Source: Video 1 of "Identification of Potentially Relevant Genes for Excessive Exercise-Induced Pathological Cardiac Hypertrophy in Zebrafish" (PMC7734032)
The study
The authors made male AB-strain zebrafish swim against a 24 cm/s current (80% of their initial critical swimming speed), 6 h a day, 6 days a week for 4 weeks, and compared their hearts with those of fish kept in housing tanks.

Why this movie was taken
It is one of two echocardiography movies used to compare heart function between the two groups. The fish was anaesthetised in tricaine and placed ventral side up in a sponge holder. The image is a single greyscale ultrasound view (Vevo 2100, 48 MHz); brightness reports echo strength, and there is no fluorescent marker. The printed label is "group1-1-1"; neither it nor the caption says whether this is a control or a trained fish. The right-hand scale is depth, marked from 1 to 10 mm. The lower strip has a yellow trace; its legend lists BPM, RR and °C. The counter runs from 1/300 to 300/300 and playback is marked 1/4X; no clock is printed. No anatomical structure is labelled.

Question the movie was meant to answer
How does the heart move in this fish, for comparison with the other group?

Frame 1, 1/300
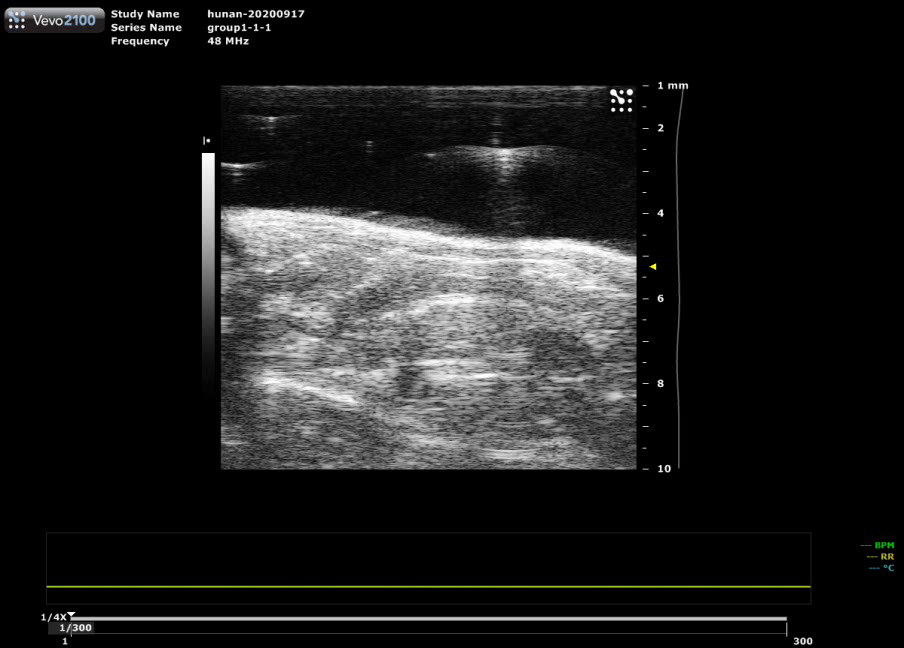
The heart of an adult zebrafish drives a single circuit: blood enters from the sinus venosus, the thin-walled atrium fills the ventricle, and the muscular, trabeculated ventricle ejects into the elastic bulbus arteriosus, which smooths flow to the gills. In each beat, pacemaker cells near the sinus venosus start a depolarisation that crosses the atrium, pauses at the atrioventricular canal and then triggers ventricular calcium release and shortening. Repeated swimming raises oxygen demand, so four weeks of training could alter ventricular filling, contraction or rate; the movie probes wall motion, although this fish's group is unknown and tricaine can itself depress the heart.

With the fish belly-up, its ventral body wall faces the probe and forms the strong sloping echo at about 4–5 mm depth. The heart normally lies just beneath this wall, so the weaker-echo, oblique region at roughly 5–6 mm, above an arched bright interface, is probably part of it. I cannot yet separate chamber, myocardium and neighbouring tissue, partly because nucleated fish red cells can scatter sound at this frequency. One still frame cannot show systole or diastole, and the flat trace with blank readouts gives no electrical phase; only rhythmic movement will identify the beating tissue.

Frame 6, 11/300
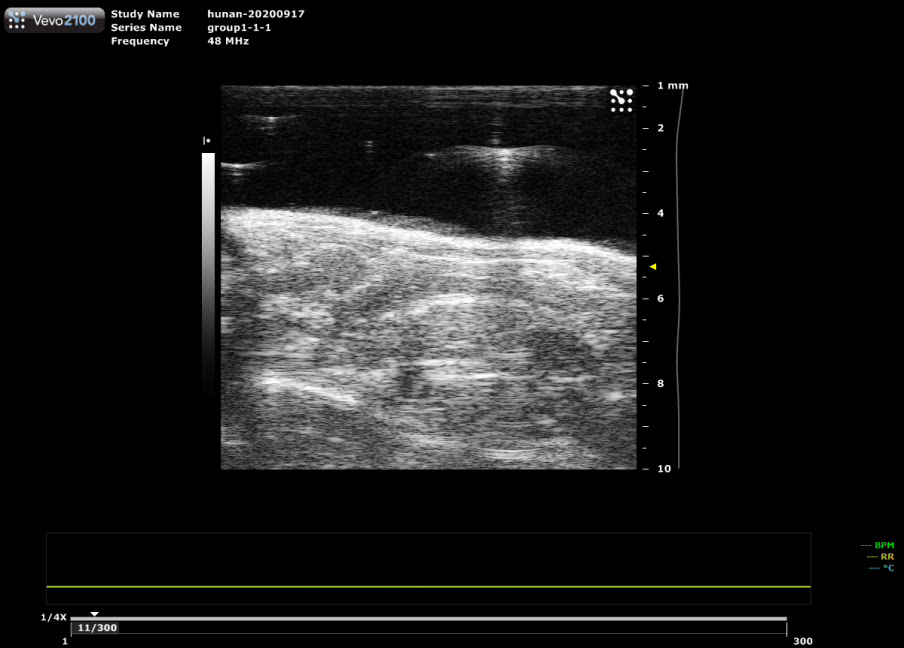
Part of the heart is probably changing shape beneath a body wall that holds still, so this looks like internal movement and not a shift of the whole fish. Just under the ventral wall, at about 5–5.5 mm depth, a rounded, weaker-echo area becomes clearer. The oblique echo along its deeper edge sharpens and lies slightly deeper, while the dark band between that edge and the fixed arched interface narrows. Most of this develops by about counter 7 and then persists.

In zebrafish the ventricle lies ventral to the atrium. One possible reading is therefore that relaxed ventricular muscle is being stretched by blood arriving through the atrioventricular valve, with the dark band as the emptying atrium. A contracting chamber pulling neighbouring tissue through the imaging plane could look similar, so I would not assign diastole yet. The moving region extends shallower than the oblique band I first singled out; seeing the movement reverse and repeat would test whether it is a heartbeat.

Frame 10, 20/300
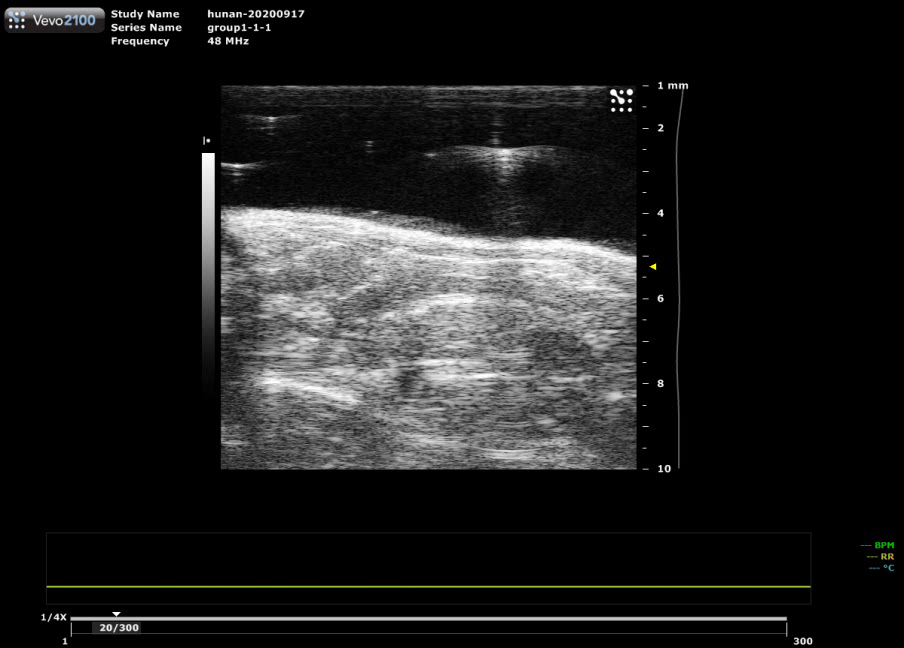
The probable ventricle expands a second time, now against the ventral body wall. Its deep edge is still displaced away from the probe when, from about counter 18, its ventral wall steps outward by roughly 0.05 mm within a few counts. The distance between the two walls has grown from about 1.20 mm at the start to 1.27 mm at 20. The body wall and arch hold still, so the chamber itself is enlarging in this plane.

The weaker-echo band between the deep edge and the arch, which had paled during the first step, darkens again by 18–20. If it is atrium, it may have emptied into the ventricle and now be taking in blood from the sinus venosus. The ventral step could then be the last of ventricular filling, or the start of contraction, when muscle tightening around trapped blood rounds the chamber before the outflow valve opens. Changing blood scatter could also alter the band, so the atrial reading is provisional.

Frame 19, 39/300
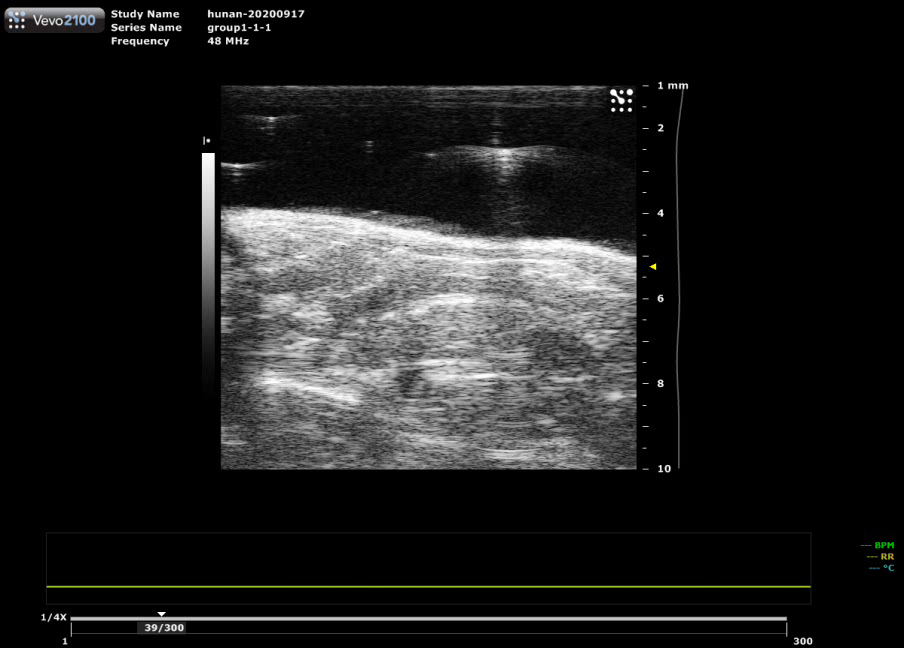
The probable ventricle reaches its widest and then starts to narrow, as it would on passing from filling into ejection. Its ventral wall keeps moving outward until about counter 29, when the walls stand about 1.31 mm apart. From about 33 the deep edge moves toward the ventral side, and the separation is down to about 1.24 mm by 39. Both walls also slide some 0.1 mm the same way along the body between 20 and 39. The chamber stays rounded throughout, and the body wall and arch stay in place.

A deep wall drawn ventrally while the ventral wall stays out fits trabeculated muscle shortening and pushing blood toward the bulbus arteriosus; in other adult zebrafish the atrioventricular annulus likewise moves ventrally in systole (PMC5278526). The fine echoes inside keep changing from count to count, so blood or trabeculae are moving there. The sliding means tissue also shifts relative to the image plane, so the narrowing is not a direct measure of ejected volume.

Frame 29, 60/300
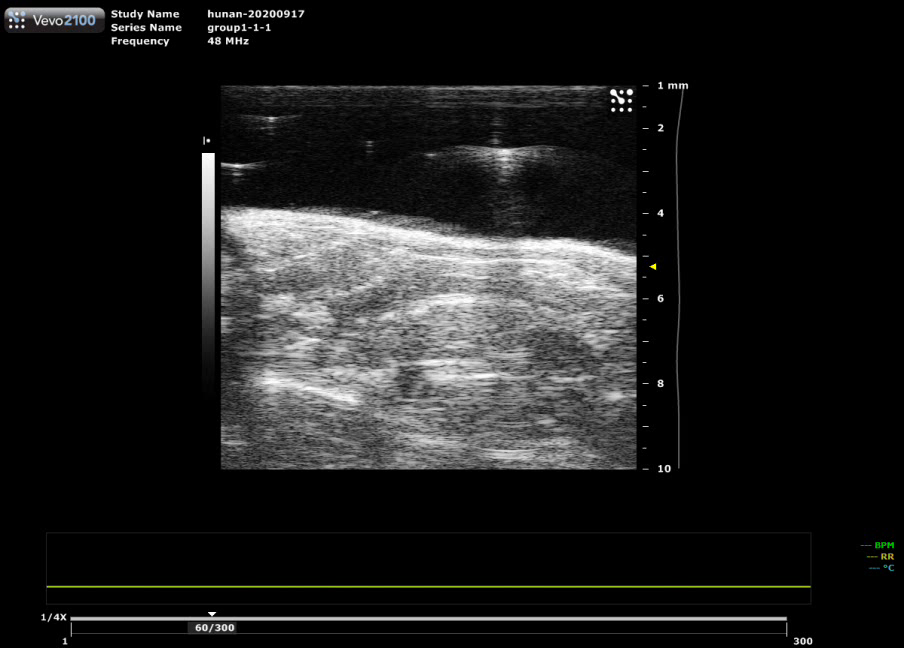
The probable ventricle finishes narrowing and then stays narrowed. Its deep edge continues slowly toward the ventral side until about counter 54, bringing the walls from about 1.24 to 1.20 mm apart, after which the separation holds to 60. The ventral wall hardly moves from its outer position, and the body wall and arch remain fixed. The change is gradual, unlike the abrupt steps early in the recording.

This fits ejection slowing toward end-systole, with the muscle still held short while the deep wall stops moving. The narrowing from the widest state is only about 8%, which is small for a whole ventricle, so muscle may also be shortening in directions this plane does not show. Echoes inside the chamber still change, but less than during the early steps, as expected if blood movement is declining. The dark band beside the deep edge stays open; an atrium filling during ventricular contraction would look like this, but its wall cannot be followed.

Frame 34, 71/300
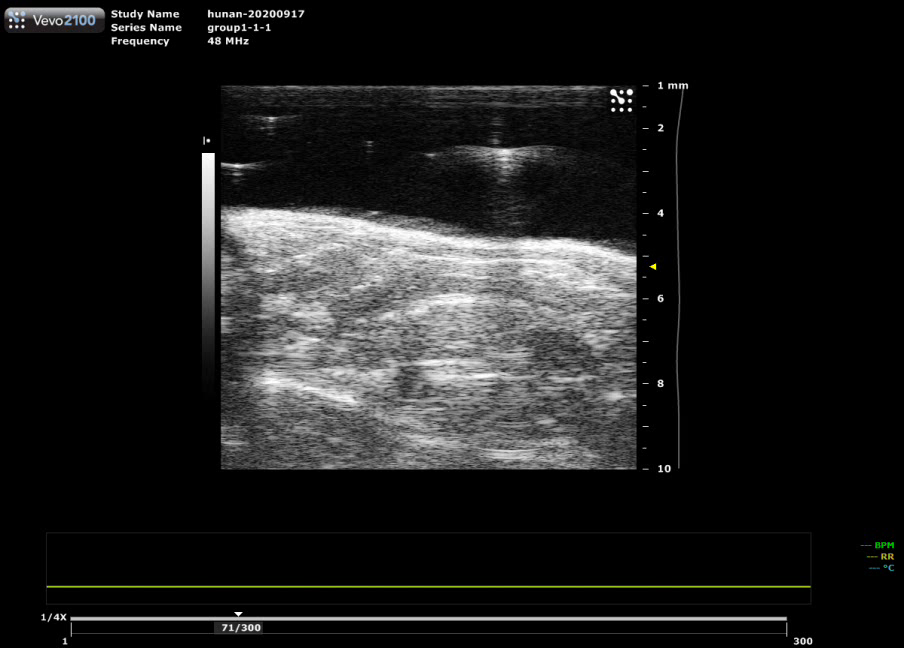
The heart begins to swing back from its contracted position. From about counter 64 the ventral wall of the probable ventricle moves inward, away from the body wall, and the deep edge moves dorsally with it. By 71 the ventral wall has shifted about 0.05 mm and the deep edge slightly less, and both have started to slide back along the body. The walls remain about 1.2 mm apart, and the body wall and arch hold still.

Two walls moving together with little change in separation suggest that the heart as a whole is recoiling as ventricular muscle lets go, while little blood has yet entered. That would be early relaxation, when calcium is pumped back into its stores. Further contraction that moves the heart dorsally cannot be ruled out from one plane. Echoes inside the chamber change more quickly again than they did near 55, so the tissue is clearly in motion and not merely flickering in brightness.

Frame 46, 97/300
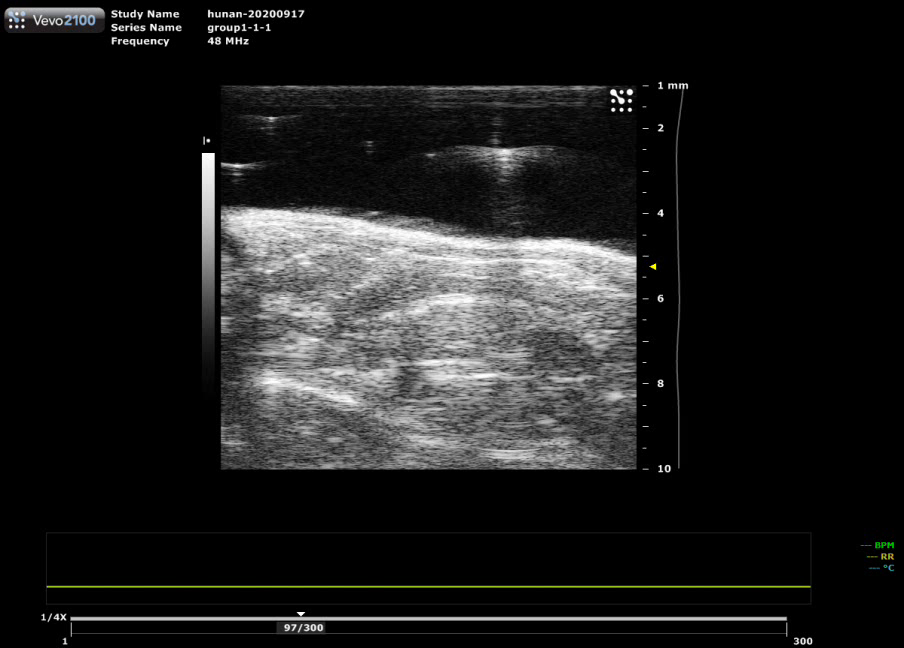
The probable ventricle completes its recoil and then rests, still small. Both walls reach their new positions by about counter 77–79, some 1.18 mm apart, and stay there to 97. From about 80 the fine echo pattern inside the chamber is almost frozen from one count to the next, whereas it changed continually through the earlier movement. The pattern closely resembles the opening frame, and the body wall and arch hold still.

A still chamber with still contents is best read as the pause between beats, with the muscle relaxed but little blood entering. This would make sense in a zebrafish, whose ventricle fills mainly when the atrium contracts and only weakly in early diastole (PMC5278526). A ventricle held in sustained contraction with little blood in it could look equally still, so wall position alone does not prove relaxation. Return to the opening state suggests most of one cycle has now passed, far longer than the 29 counts I first proposed.

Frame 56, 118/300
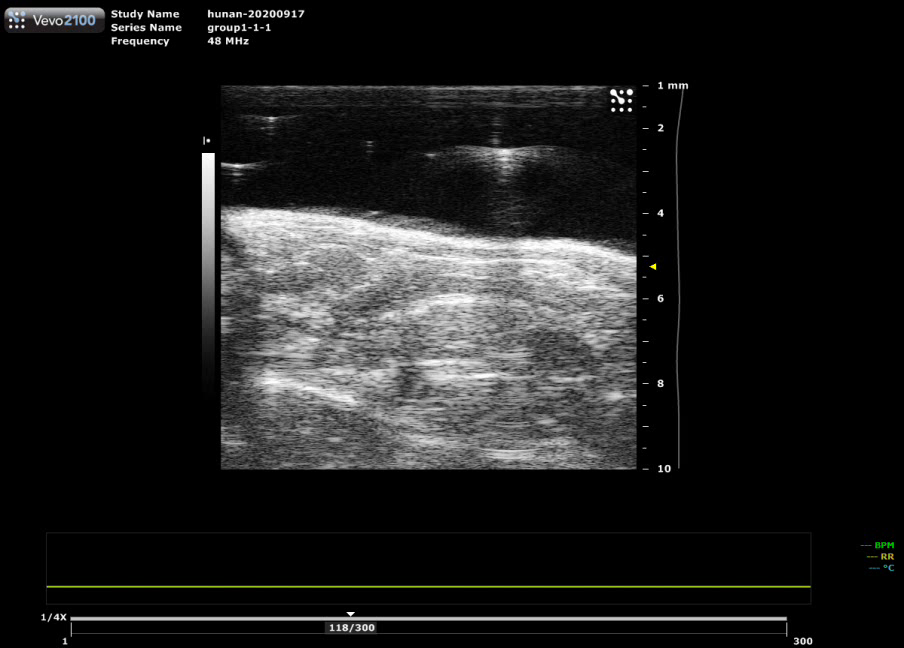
The probable ventricle stays at rest until about counter 111 and then begins to fill abruptly. Through the pause its walls and internal echoes hardly change. At 113–116 the internal pattern starts to change rapidly, tissue on the opposite, shallower side of the outflow end shifts, and the deep edge begins to move. By 118 a rounded, weaker-echo chamber is clearer beneath the ventral wall. The body wall and arch hold still.

This repeats the movement seen at about 5–11, roughly 107 counts later, and is the first real recurrence. It establishes a likely beat of that length and replaces the cycle of about 30 counts I had entertained. The dark band beside the deep edge pales as the chamber enlarges, as it did in the first beat. An atrium contracting and emptying through the atrioventricular valve would explain both changes, and zebrafish ventricles do fill mainly this way, but no chamber label or flow signal confirms it.

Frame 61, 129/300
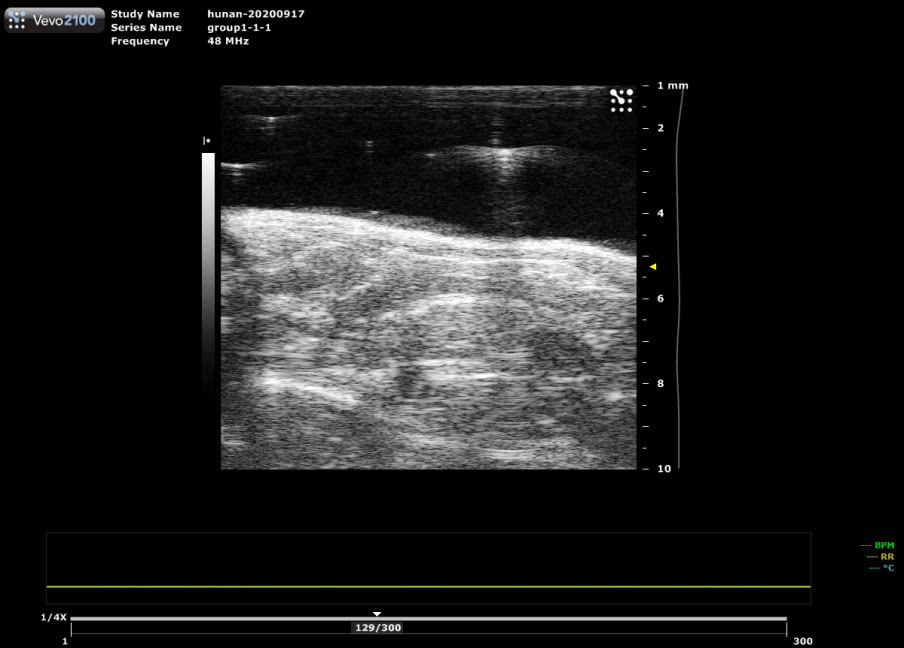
The probable ventricle keeps enlarging, in the same two steps as in its first beat. From 118 to about 124 its deep edge moves dorsally by roughly 0.06 mm; then from about 127 its ventral wall steps outward toward the body wall. The separation rises from about 1.18 to 1.27 mm by 129, and the oblique echo along the deep edge sharpens. The body wall and arch hold still.

The first step probably reflects blood driven in by the atrium, because the dark band is at its palest while the deep edge moves. The second follows about 14 counts after filling began, as it did at 5 and 18–20. It could be the end of filling or the start of ventricular contraction after conduction has paused at the atrioventricular canal. The close repeat of order and delay argues against random slippage of the imaging plane. Without an electrical signal I cannot place the beginning of systole between the two steps.

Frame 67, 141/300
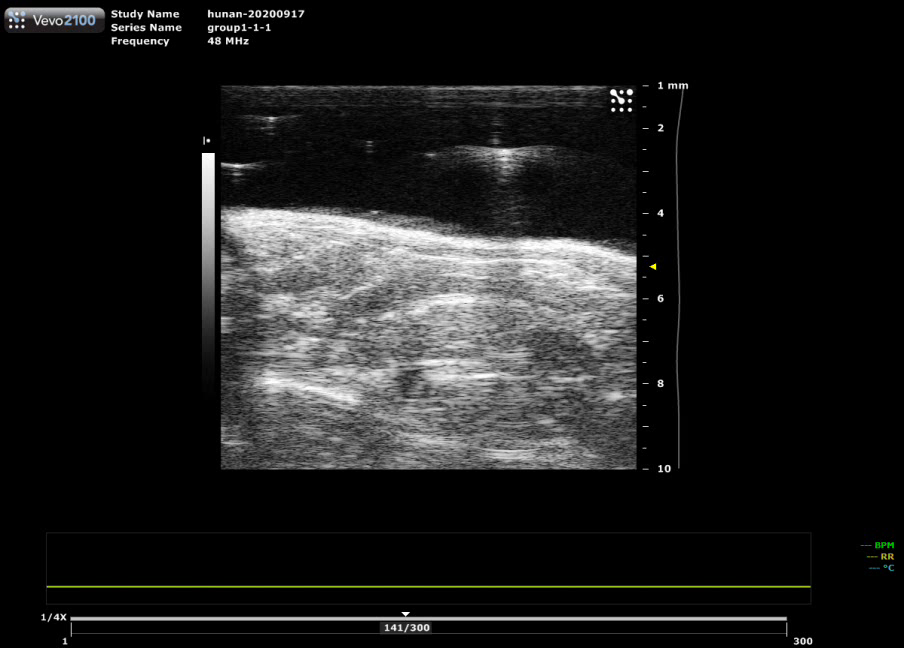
The probable ventricle reaches its widest for the second time and begins to narrow. Its ventral wall moves outward until about counter 137, when the walls are about 1.31 mm apart, the same as in the first beat. By 141 the deep edge has started back toward the ventral side and the separation is slightly smaller. The body wall and arch hold still.

Reaching the same maximum twice suggests that each beat fills the chamber to a similar extent. The turn from widening to narrowing lies close to end-diastole or early ejection, as ventricular muscle overcomes the pressure in the bulbus arteriosus. The dark band has darkened again after paling during filling, consistent with an atrium beginning to refill. In the first beat this widest state came near 29, about 108 counts earlier. The rhythm over these two beats therefore looks regular, and I have no sign of a missed or unusually weak contraction.

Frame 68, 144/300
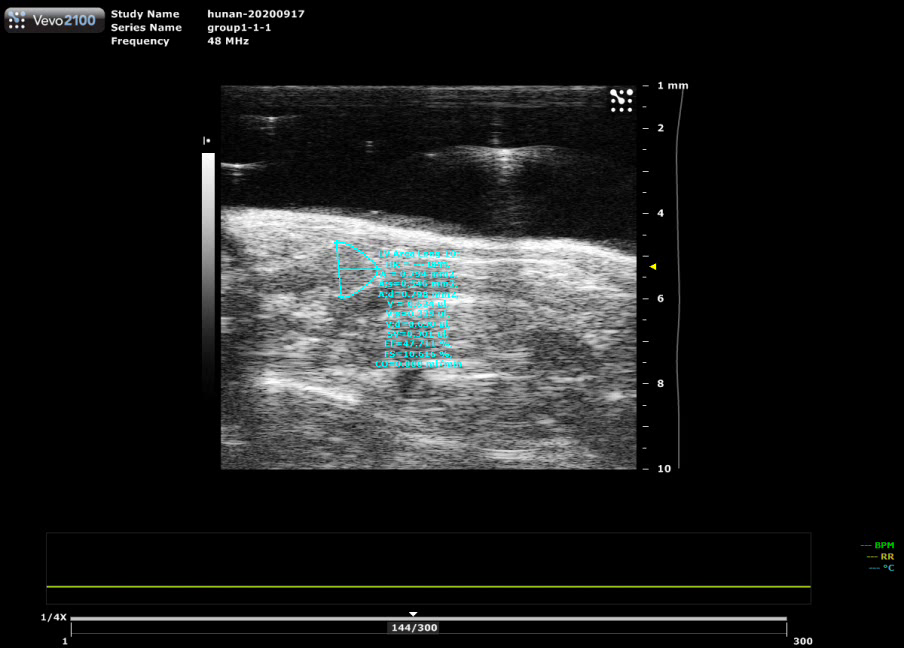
The ventricle is just past its widest in this beat. The investigators' measurement now appears over it, labelled "LV" although a fish has only one ventricle. Their outline runs from just under the ventral wall to about 6 mm deep; its two ends at the base lie on the ventral and deep echoes I have been following. This supports reading the rounded area as ventricle, and leaves the dark band outside it, still unidentified.

The blurred readout gives about 0.79 mm² for this outline, nearly the listed diastolic 0.80 and well above the systolic 0.55. The tissue agrees that this is close to maximum size. The listed ejection fraction of about 48% implies that the muscle expels nearly half its blood per beat, but that compares chosen phases using a geometric model and is not a contraction seen here. Heart rate is blank, so cardiac output cannot be judged. The text hides part of the tissue.

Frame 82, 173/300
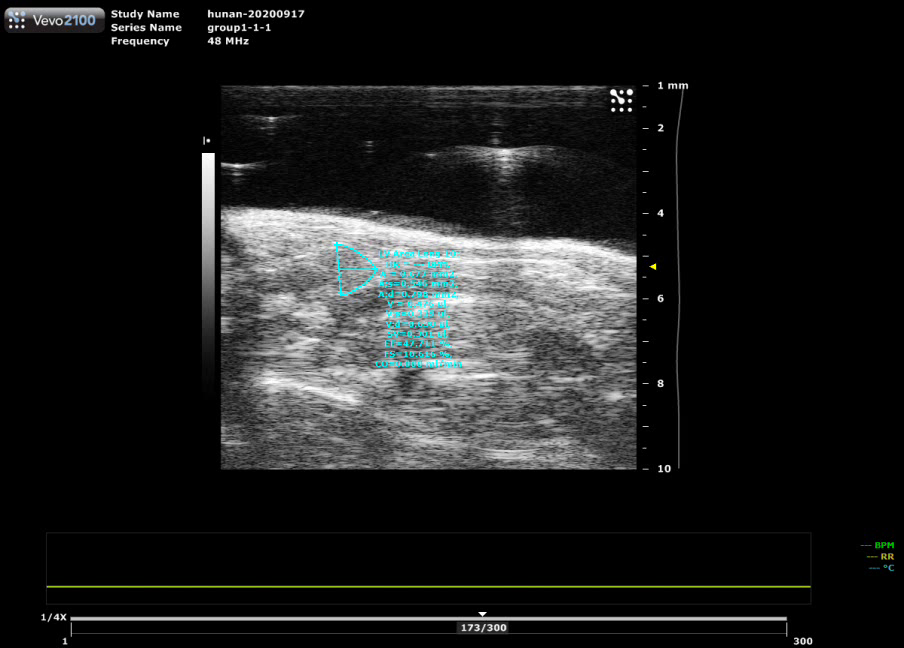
The ventricle probably narrows early in this interval and then holds, but the measurement drawn over it does not follow that course. The deep edge moves about 0.05 mm toward the ventral side by about 170, and visible tissue at the base passes through the same states as between 35 and 62 in the first beat. This fits trabeculated muscle pushing blood toward the bulbus arteriosus and then remaining short. The body wall and arch hold still.

The investigators' outline instead shrinks steadily: its blurred readout falls from about 0.79 to 0.68 mm², nearly halfway to the listed systolic area, and its volume from about 0.62 to 0.48 µl. Its almost constant rate differs from the first beat, where narrowing was complete about 25 counts after the widest state. The software is probably interpolating between outlines drawn at diastole and systole, which would miss real changes in contraction speed. At best the readout at 144 marks a frame near the chosen diastole.

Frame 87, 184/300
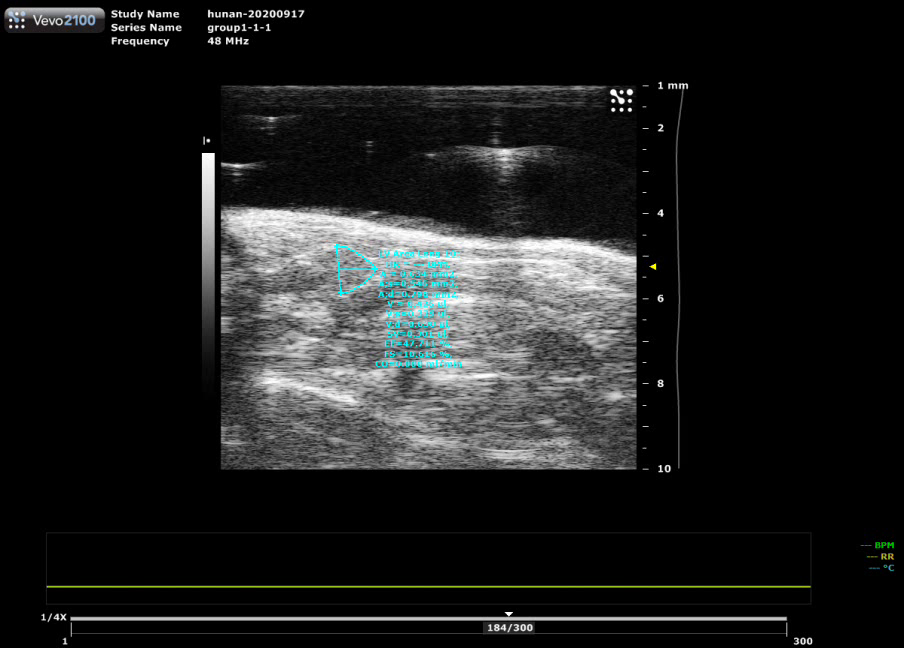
The ventricle swings back from its contracted position during this interval, so the heart moves briskly under a measurement that does not register it. From about counter 175 the deep edge moves dorsally by roughly 0.05 mm, and the visible tissue at the base returns toward its resting arrangement. The same recoil occurred at about 65–75, some 107 counts earlier, and the body wall and arch again hold still. It is probably relaxation, with little refilling, as ventricular muscle lets go.

The outline alone shrinks smoothly, its blurred area falling from about 0.68 to 0.63 mm² and its volume from about 0.48 to 0.43 µl. That is nearly the same area loss per count as before 173, straight through a quick movement of the wall, which strengthens the case for interpolation. At this pace it would reach its listed systolic area near 207. The shrinking outline should therefore not be read as one slow contraction.

